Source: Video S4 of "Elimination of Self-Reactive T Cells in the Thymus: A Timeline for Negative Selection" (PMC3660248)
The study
The authors add a peptide recognised by the F5 T cell receptor to living mouse thymic slices and follow the F5 thymocytes (developing T cells) over time by two-photon microscopy and flow cytometry.

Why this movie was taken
It shows the lowest of three peptide doses tested (100 pM NP366-374; the others were 1 nM and 1 µM). Purified CD4+CD8+ F5 TCR transgenic thymocytes were loaded with the calcium dye Indo-1 LR and overlaid on wild-type slices; only they are labelled. Red is Ca2+-bound dye, green is Ca2+-free dye, so a higher red-to-green ratio means higher intracellular calcium. Peptide was added to the perfusion medium during the run. After a title card there are two movies. White lines are trajectories of selected cells. In the second movie a graph at right plots one cell's corrected calcium ratio (red) and interval speed over 150 s (blue); its arrow marks peptide addition, about 17 min on a 0-60 min axis. Volumes were scanned every 30 s, according to the methods. The region is probably medulla. Scale bar 20 µm.

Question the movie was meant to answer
What do intracellular calcium and movement of individual thymocytes do before and after a low dose of peptide is added?

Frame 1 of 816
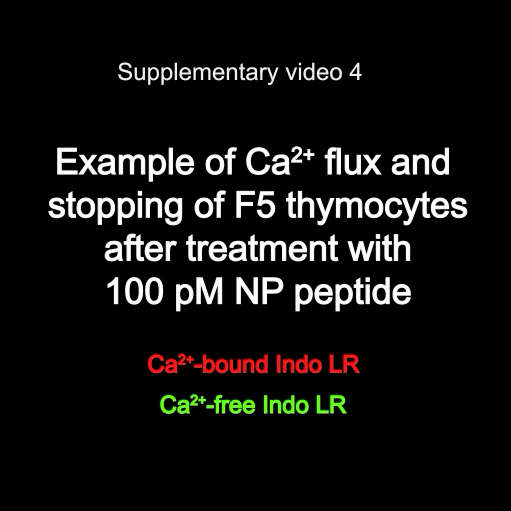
F5 thymocytes are developing T cells that all carry one receptor, specific for the influenza peptide NP366-374 held in the MHC class I molecule H-2Db. At the CD4+CD8+ stage, such cells normally crawl through the thymic stroma, testing self-peptides on epithelial and dendritic cells. Weak binding supports survival. Strong binding can trigger negative selection, which removes self-reactive cells, so the added peptide stands in for a self-antigen here.

In T cells generally, receptor engagement activates Lck and ZAP-70, then PLCγ1. The resulting IP3 empties calcium from the endoplasmic reticulum, and store-operated channels at the plasma membrane then sustain the rise. Raised calcium can itself act as a stop signal, probably by weakening the actomyosin-driven crawling, which would hold the thymocyte against the presenting cell and prolong signalling. Indo-1 LR reports the calcium step, and the tracks report the motility step. At 100 pM few presenting cells may display enough peptide, so responses could be delayed, brief or uneven between cells.

No cells are visible yet: this is the title card, which announces calcium flux and stopping after peptide. That is the authors' conclusion, so the baseline before peptide still has to be seen.

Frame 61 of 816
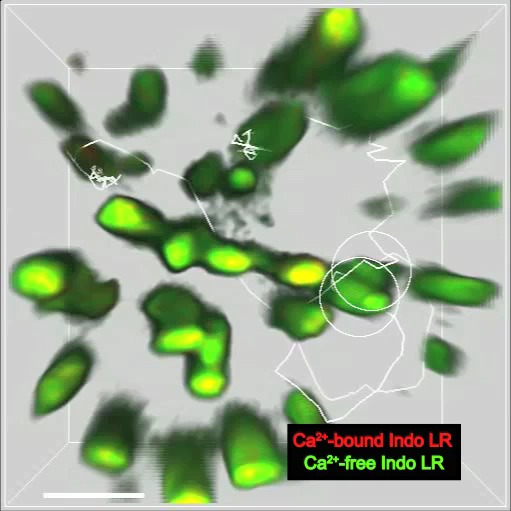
The F5 thymocytes are now visible and most appear to be at resting calcium: Ca2+-free Indo-1 dominates nearly all of them, which would fit little sustained receptor signalling. This is probably the baseline, since no peptide cue is shown. A few cells, including some in the chain of touching cells, have a core where Ca2+-bound signal is also strong. That could be a modest calcium rise, but brightness from heavy dye loading or overlap in depth could give the same look, so I would not call it a response. The stretched shapes near the edges are partly the perspective view, so they are weak evidence of crawling polarity.

The tracks suggest two behaviours, long wandering paths and tight knots where a cell stayed put. One path joins a long run to a knot, as a crawling cell that arrests would. The lines seem to be drawn in full in advance, so this single frame cannot show which came first, or whether calcium rose with the pause.

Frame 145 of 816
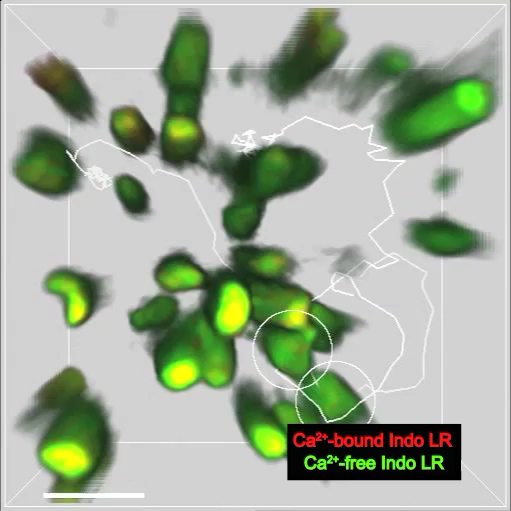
The F5 thymocytes crawl actively while staying mostly at low calcium, so this is probably still the baseline, as no peptide cue has appeared. Two circled cells migrate along their tracks, first outward and then curving back, and end close together. Each loops through a region about 25-30 µm across at an apparent 6-7 µm/min, if volumes were scanned every 30 s. Both stay dominated by Ca2+-free Indo-1 throughout, with no lasting pause. Neighbours also rearrange and the earlier chain of touching cells breaks up, which tissue drift alone would not do. The chain was therefore a passing encounter, not a stable cluster.

Such motion probably reflects actin-driven crawling over the stroma, with brief scanning of self-peptides too weak to hold the cells. The similar routes may reflect shared stromal paths or chemokine cues, but two cells cannot settle that. Some other cells show strong Ca2+-bound signal, but their Ca2+-free signal is strong too, so dye load or saturation remains likely. Across the field the balance between the two forms does not change, as expected without receptor signalling. The arrest implied by the knotted tracks has not yet been reached.

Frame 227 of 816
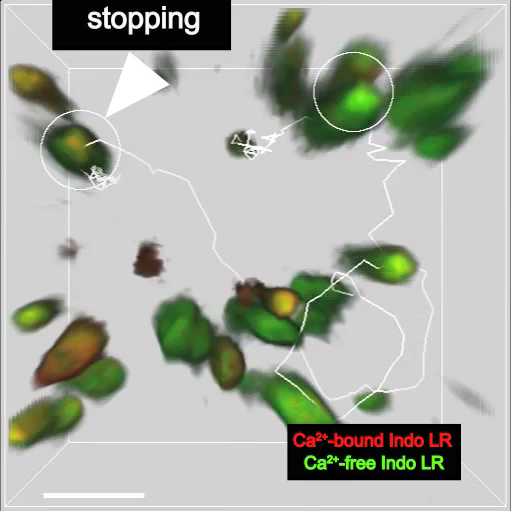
Peptide has now been added, but F5 thymocytes do not stop at once. The two circled cells keep crawling and move apart at an apparent 7-8 µm/min, no slower than before, and both remain mostly at low calcium. The first is marked as stopping only about 8 min after the cue appears, if scans are 30 s apart. Peptide must first perfuse into the slice and load onto H-2Db, and at 100 pM a thymocyte probably has to search before finding a presenting cell with enough of it.

That first cell slows as it reaches its knot. Its centre shows more Ca2+-bound Indo-1 only at the last time point, as expected if receptor engagement is opening calcium entry, but a single scan could also be chance. The other cell is still travelling, so responses look uneven.

The wider population has begun to change too. Its balance of bound to free dye was flat before the cue and starts creeping upward about 5 min after it, because a minority of cells turn clearly Ca2+-bound. One at the edge already looked that way around peptide addition, so not every high ratio reflects peptide. Very dim cells need caution, as they may be leaving the imaged depth.

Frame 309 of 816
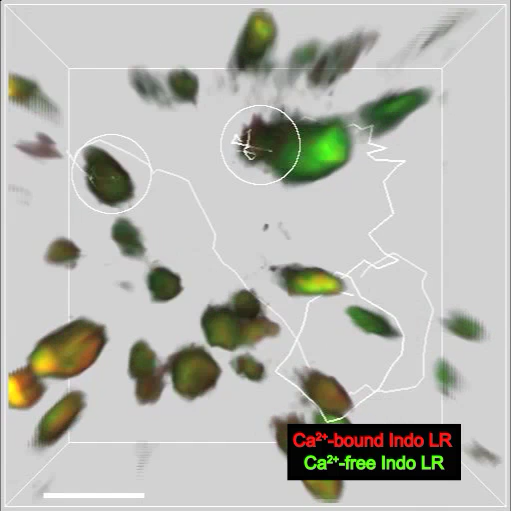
Both followed F5 thymocytes have now arrested, dropping from about 7-8 to under 2 µm/min, so the low peptide dose coincides with stopping in cells that crawled freely before. The first drifts a few micrometres and then jitters within its knot; the second enters its own knot and stays. Slowing is widespread: typical apparent steps across the field fall from about 4 to 2.5 µm/min, although some neighbours still rearrange. Probably many cells, including these two, have met a presenting cell with enough peptide on H-2Db, and adhesion plus weakened crawling holds them there.

Calcium rises over the same period, unevenly. The second cell turns toward the Ca2+-bound form as it stops, to roughly twice its crawling balance, and keeps most of that shift. A bright low-calcium thymocyte overlaps it, which would dilute the rise rather than create it. The first cell behaves differently: its bound core fades and it is mostly Ca2+-free for much of the next 10 min, shifting back toward the bound form in the last few scans. Brief spikes could fall between scans, or adhesion may outlast them.

The whole field also drifts toward the Ca2+-bound form, by more than half, even among cells of similar brightness. The flat baseline argues against steady dye bleaching, so a gradual population response to peptide is likely.

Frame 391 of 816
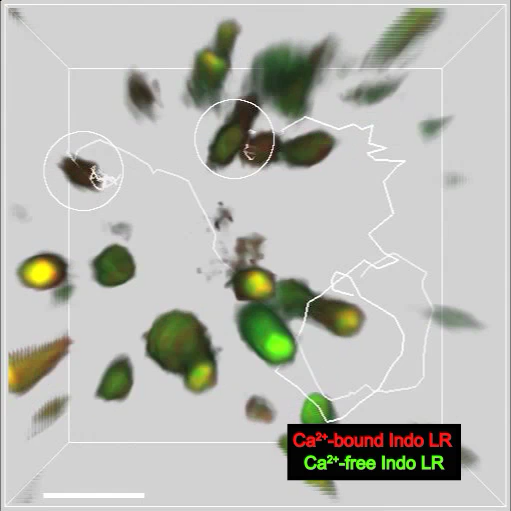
Both followed F5 thymocytes stay arrested, so the stop is now sustained. Each only jitters within about 5-7 µm, at under 2 µm/min, adding short segments to its knot. Neighbours still regroup and separate, but typical apparent speeds across the field stay near half of baseline. This suggests that many cells are held, probably by adhesion to peptide-bearing presenting cells, while enough movement persists to argue against wholesale tissue failure.

Calcium during this arrest is raised on average but not steady. The first cell swings between a mostly Ca2+-free look and a clear Ca2+-bound tint, at typically twice its crawling balance, and ends on the bound side. This could be repeated calcium spikes, as known in T cells during weak or intermittent signalling, though noise in so dim a cell adds to the swings.

The second cell strengthens its Ca2+-bound tint and holds it for most of the interval, at more than twice its crawling balance, which would fit sustained calcium entry. Cells of equal brightness had lower ratios before peptide, so dimness alone does not explain this. A bright low-calcium thymocyte stays beside it for most of that time, and by the end several dim cells crowd its circle, so the last readings are unclear. Unlabelled stroma hides whether the followed cells share a presenting cell.

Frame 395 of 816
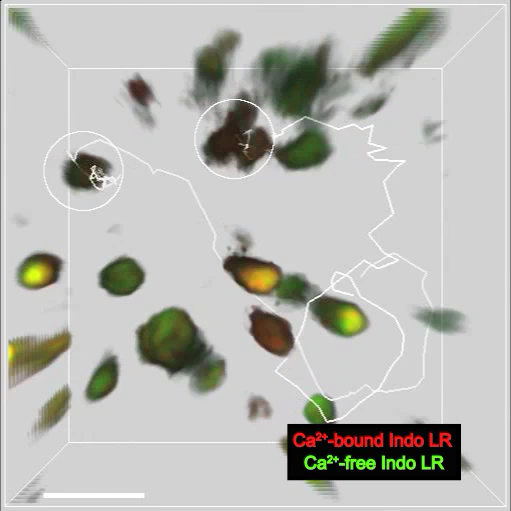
An F5 thymocyte outside the followed pair, near the centre of the field, may have fluxed calcium sharply. It was the brightest low-calcium cell here. One scan later, a cell of the same tilt and almost the same place shows mainly Ca2+-bound Indo-1. Its Ca2+-free signal has fallen to about a third, which calcium binding would cause and dye load would not. The Ca2+-bound signal has hardly risen, however, and the cell's visible area has roughly halved. Replacement by a smaller neighbour or a change of depth therefore remains possible, particularly as the bright cell had been shifting position between scans.

If it is the same cell, the speed would fit store release followed by channel entry after a receptor meets enough peptide. The thymocyte just above also shifts modestly toward the bound form, while the one to its right and the one beside the second circle shift back toward the free form. Responses are thus probably cell by cell, as sparse peptide would give.

Both followed cells remain arrested, and the first loses some of its Ca2+-bound tint, again without moving off.

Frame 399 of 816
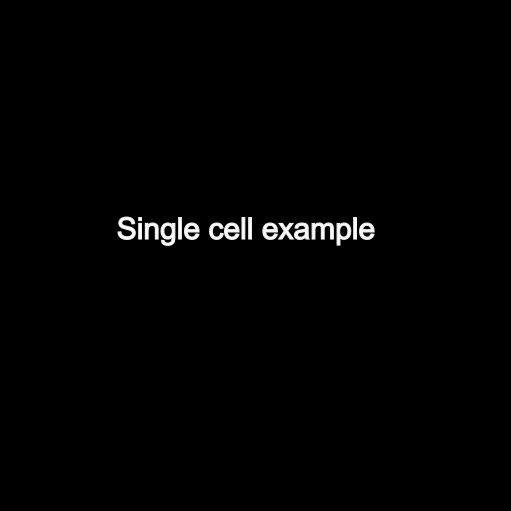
The F5 thymocytes show no further change before the first movie ends, and a title card now introduces a single-cell example. Both followed cells are therefore last seen arrested in their knots. The apparent calcium flux in the thymocyte near the centre rests on that final time point alone, so whether its calcium stayed high, or whether the cell then stopped, remains unknown.

What this population has shown is crawling at low calcium, then a slow, uneven drift toward the Ca2+-bound form and general slowing after peptide. Two cells arrested with calcium that was raised but fluctuating and hard to read. One cell's measured ratio can now test how closely calcium and arrest go together, because a corrected ratio is more reliable than judging dim, overlapping cells by eye. If receptor signalling causes the stop, calcium should rise after the peptide arrow, at or just before the fall in speed. Speed is averaged over 150 s, however, so an order closer than a couple of minutes will not be resolved. A cell chosen as an example also cannot say how common the response is.

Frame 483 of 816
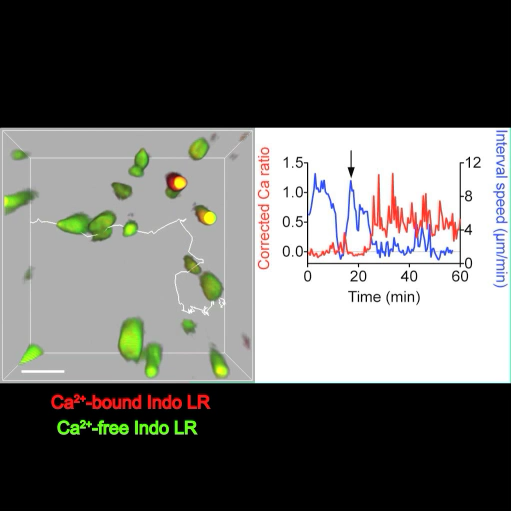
The measured thymocyte behaves as receptor signalling predicts: it raises calcium as it arrests, about 8 min after peptide. The full graph shows its ratio leaving baseline near 25 min while speed falls from about 6 to 2 µm/min, too close to order given the averaging. The ratio then stays near 0.4-0.5 with spikes to about 1.3, probably store-operated entry plus repeated release or re-engagement. So calcium can be sustained at this dose and coincide with arrest, although the cell briefly speeds up at 43-48 min with calcium still high.

Before peptide, the cell also nearly stops around 13 min with a small calcium rise to about 0.3, then recovers, perhaps a brief self-peptide contact. Persistence thus distinguishes the later response.

The images themselves are about 4 min into the run: a mostly Ca2+-free thymocyte advances from the track's start, away from the terminal knots. Two neighbours already look strongly Ca2+-bound, so that appearance need not mean peptide.

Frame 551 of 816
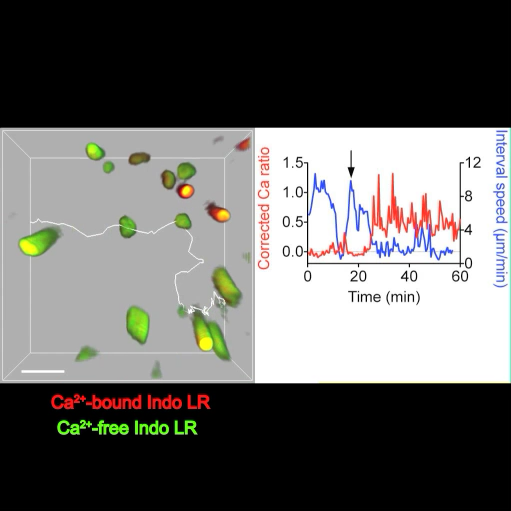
The measured thymocyte stops at the first sharp turn before any peptide, and its calcium rises slightly while it waits. A mostly Ca2+-free cell runs along the first stretch of track at roughly 5 µm/min over its last few minutes, becomes compact on reaching the turn and then stays within a few micrometres for about 4 min. During the stop it takes on a Ca2+-bound tint for about 2 min and then returns nearly to its earlier state, while a second thymocyte lingering farther back on the path stays low throughout. Crowding early on the path makes its earlier identity uncertain.

This matches the graph's stop near 13 min and its small, brief calcium peak at about 14.5 min. A weak self-peptide contact would explain both the halt and the transient, with too little signalling to hold the cell for long. The calcium tint appears after the cell has already slowed, however, so loss of polarity before turning may have come first.

The two strongly Ca2+-bound neighbours remain nearly in place, and one shifts further toward the bound form. High calcium with little movement therefore exists before peptide, perhaps from endogenous ligand, cell damage or dye trapped in organelles. Other thymocytes keep moving, so the tissue still supports migration.

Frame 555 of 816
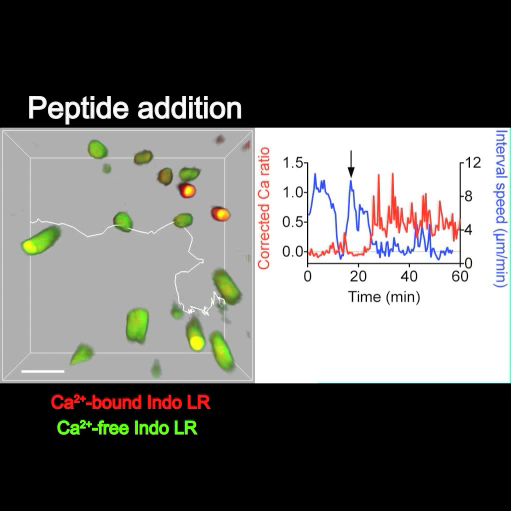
Peptide now enters the perfusion medium, about 16 min into the run, so this view is effectively the last baseline, and the F5 thymocytes cannot yet be answering it. Only one scan has passed, and NP366-374 must still diffuse into the slice and load onto H-2Db. The probable measured thymocyte remains at the first sharp turn, mostly Ca2+-free. Its slight calcium rise of the previous minutes is essentially over, and it has lengthened a little, which may be repolarisation before it crawls on or merely scan-to-scan variation.

The graph's speed peak at the arrow does not contradict a cell still at the turn. The speed trace ends about 2.5 min before the calcium trace, so each value probably describes the following 150 s. If so, this cell should leave the turn soon, and peptide arrival alone does not stop it.

The two strongly Ca2+-bound neighbours keep that state at the cue, so their signal is not a response to added peptide. Two low-calcium cells near the terminal knots separate, showing that migration continues.

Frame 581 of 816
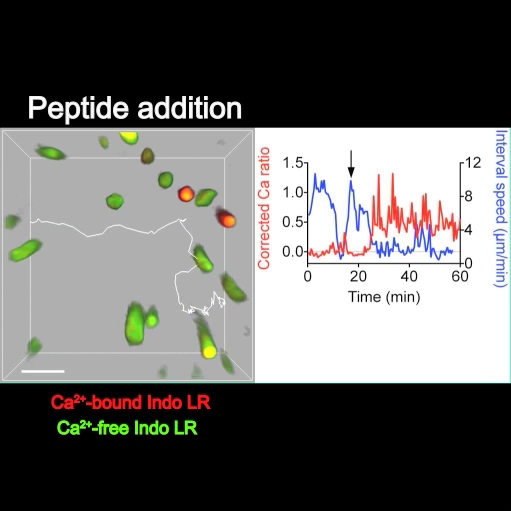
The measured F5 thymocyte resumes crawling at low calcium, so peptide in the medium is not yet stopping it. It stays at the first turn briefly, then advances in successive steps to the next bend, about 20 µm away, becoming longer along its path. It has therefore probably repolarised and rebuilt actin-driven traction. Its faint Ca2+-bound tint fades as it runs, matching the graph's flat ratio and renewed speed just after the arrow. This supports the earlier prediction that the cell would leave, and argues that its pause was reversible. Probably it has not yet met enough NP366-374 on H-2Db, either because peptide is still loading or because suitable presenting cells are sparse.

The two strongly Ca2+-bound neighbours still hold their places. A low-calcium thymocyte comes up against one and then separates, staying low, so contact with a high-calcium cell does not pass the signal on. Other colour shifts here are small or reverse, so they do not show a peptide response.

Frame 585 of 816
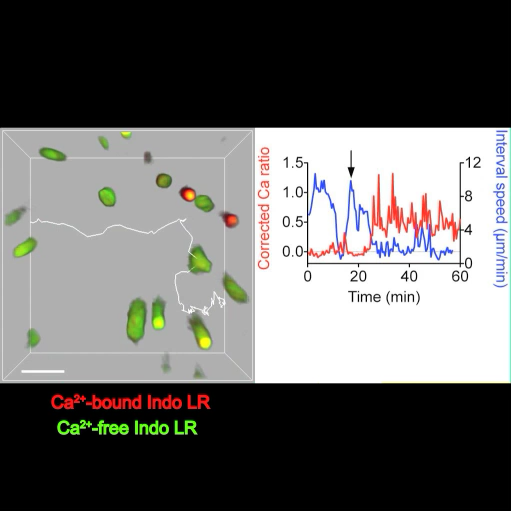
The measured F5 thymocyte is probably turning rather than arresting. At the bend it gives up its elongated crawling shape and broadens, with a new bulge on the side toward which its track next runs, while its centre barely moves. Crawling T cells commonly turn this way, with actin-driven protrusion building a new front as the old one loses dominance. Overlap with another cell in depth could also widen the outline, so the next step along the track is the test. The graph's short dip in speed near 20 min, at flat calcium, would fit this turn.

The cell stays mostly Ca2+-free, so it shows no sign of having met enough NP366-374 yet. Changing shape and slowing therefore need no calcium rise, as at the first turn.

One strongly Ca2+-bound neighbour becomes more compact and the other changes little, and both hold their places. A low-calcium thymocyte now touches the latter and stays low.

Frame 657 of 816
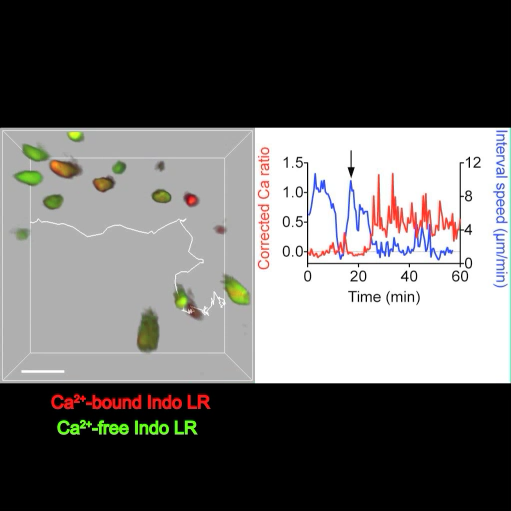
The measured F5 thymocyte completes its turn and then arrests, so the change of shape at the bend was indeed steering. It crawls about 20 µm to the first knot, where the authors mark stopping about 7 min after the peptide cue appears, and settles there by about 25 min. A Ca2+-bound tint appears at that spot at about 24 min, as the cell takes its last steps. This fits the graph's rise near 25 min and suggests it has met a presenting cell with enough NP366-374 to open calcium entry and weaken crawling.

A second, bright low-calcium thymocyte crawls in from below and stops at the same place. Within a few minutes the two can be told apart: a dim, mostly Ca2+-bound one slightly ahead, probably the measured cell given the graph's high ratio, and the brighter newcomer, which itself flickers between mostly free and mostly bound. Both may be engaging one presenting cell; high-calcium, slow thymocyte clusters have been seen around efficient presenting cells in other thymic slices (PMC6525199). Their overlap blurs whether calcium or stopping came first.

Other thymocytes respond too, each in its own time. Two in the upper group turn clearly Ca2+-bound over several scans, while a third in that group, the cell near the terminal knots and the large lower cell show shorter shifts, the last again at the end. This fits an uneven, delayed peptide response. One long-standing high-calcium neighbour fades, leaving the imaged depth or losing dye, so its calcium can no longer be judged.

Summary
F5 thymocytes crawl through thymic stroma sampling peptide–MHC. Strong receptor engagement is known to raise calcium through store release and channel entry, and high calcium can weaken crawling and hold the cell at its presenting cell. In the first movie, thymocytes crawled at low calcium (frames 61–145). After the peptide cue (frame 163), both followed cells kept moving at 7–8 µm/min, then arrested one after the other, about 8 and 11 min later if scans were 30 s apart, and stayed in their knots to frame 395. Their bound-to-free balance rose to about twice baseline, early in one cell and with large swings in the other. Across the field, cells drifted toward the Ca2+-bound form from about 5 min after the cue, and typical apparent speed fell from about 4 to 2 µm/min.

In the second movie, which covers 60 min, the graphed cell ran at 6–10 µm/min, paused near 13 min with a brief calcium rise and recovered. Peptide arrived at about 17 min. The cell crawled on and turned, then slowed to about 2 µm/min near 25 min as its ratio rose from near zero to about 0.4–0.5, with spikes to 1.3, lasting to 60 min. After frame 657 the dim Ca2+-bound cell on its track moves slowly from knot to knot, while the bright cell at the first knot stays and flickers. The delay probably reflects peptide penetration, loading and search for a suitable presenting cell.

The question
The movie largely answers this. Before peptide, most thymocytes keep calcium low and crawl, with occasional pauses (frames 61, 145, 551). After 100 pM peptide, three followed cells continue for several minutes and then arrest (217–391, 599–657). For the graphed cell, arrest clearly coincides with a sustained, spiking calcium rise about 8 min after addition. For the two earlier cells, arrest is clear and calcium rises, but dimness and overlap make its timing rough. Whether calcium leads stopping is unresolved, because speed is averaged over 150 s. The companion 1 µM movie (Video S3) shows nearly the whole field shifting to the bound form within a couple of minutes, so the slower, uneven rise here fits the lower dose. This movie has no vehicle control or non-specific cells; in Video S1 a polyclonal thymocyte keeps crawling after peptide while F5 tracks end in knots, which supports specificity without proving it here.

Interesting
1. The graphed thymocyte nearly stops near 13 min, before peptide, and its calcium rises briefly to about 0.3 while it waits at the turn (frames 533–549). This may be a brief self-peptide contact, or a turn with a chance fluctuation. The pause and small rise are clear, the cause uncertain. Blocking H-2Db, or using slices lacking MHC class I, should reduce such pauses if self-recognition drives them.

2. Two thymocytes are strongly Ca2+-bound and nearly stationary before peptide (frame 555). They may be engaging endogenous ligand, be damaged, or hold dye trapped in organelles, which another Indo-1 slice study suspected after long incubation (PMC6525199). I am confident of the state, not the reason. Adding a death dye and imaging in MHC class I-deficient slices would separate these.

3. The graphed cell speeds up to about 4–5 µm/min at 43–48 min while its ratio stays raised, and in the images a dim Ca2+-bound cell leaves the middle knot for the terminal ones over those minutes (frames 717–747). High calcium may therefore permit slow movement along or between presenting cells. I am fairly sure of the move, less so of the reason. Labelling dendritic cells and tracking thymocytes sparsely would show whether it changes partners.

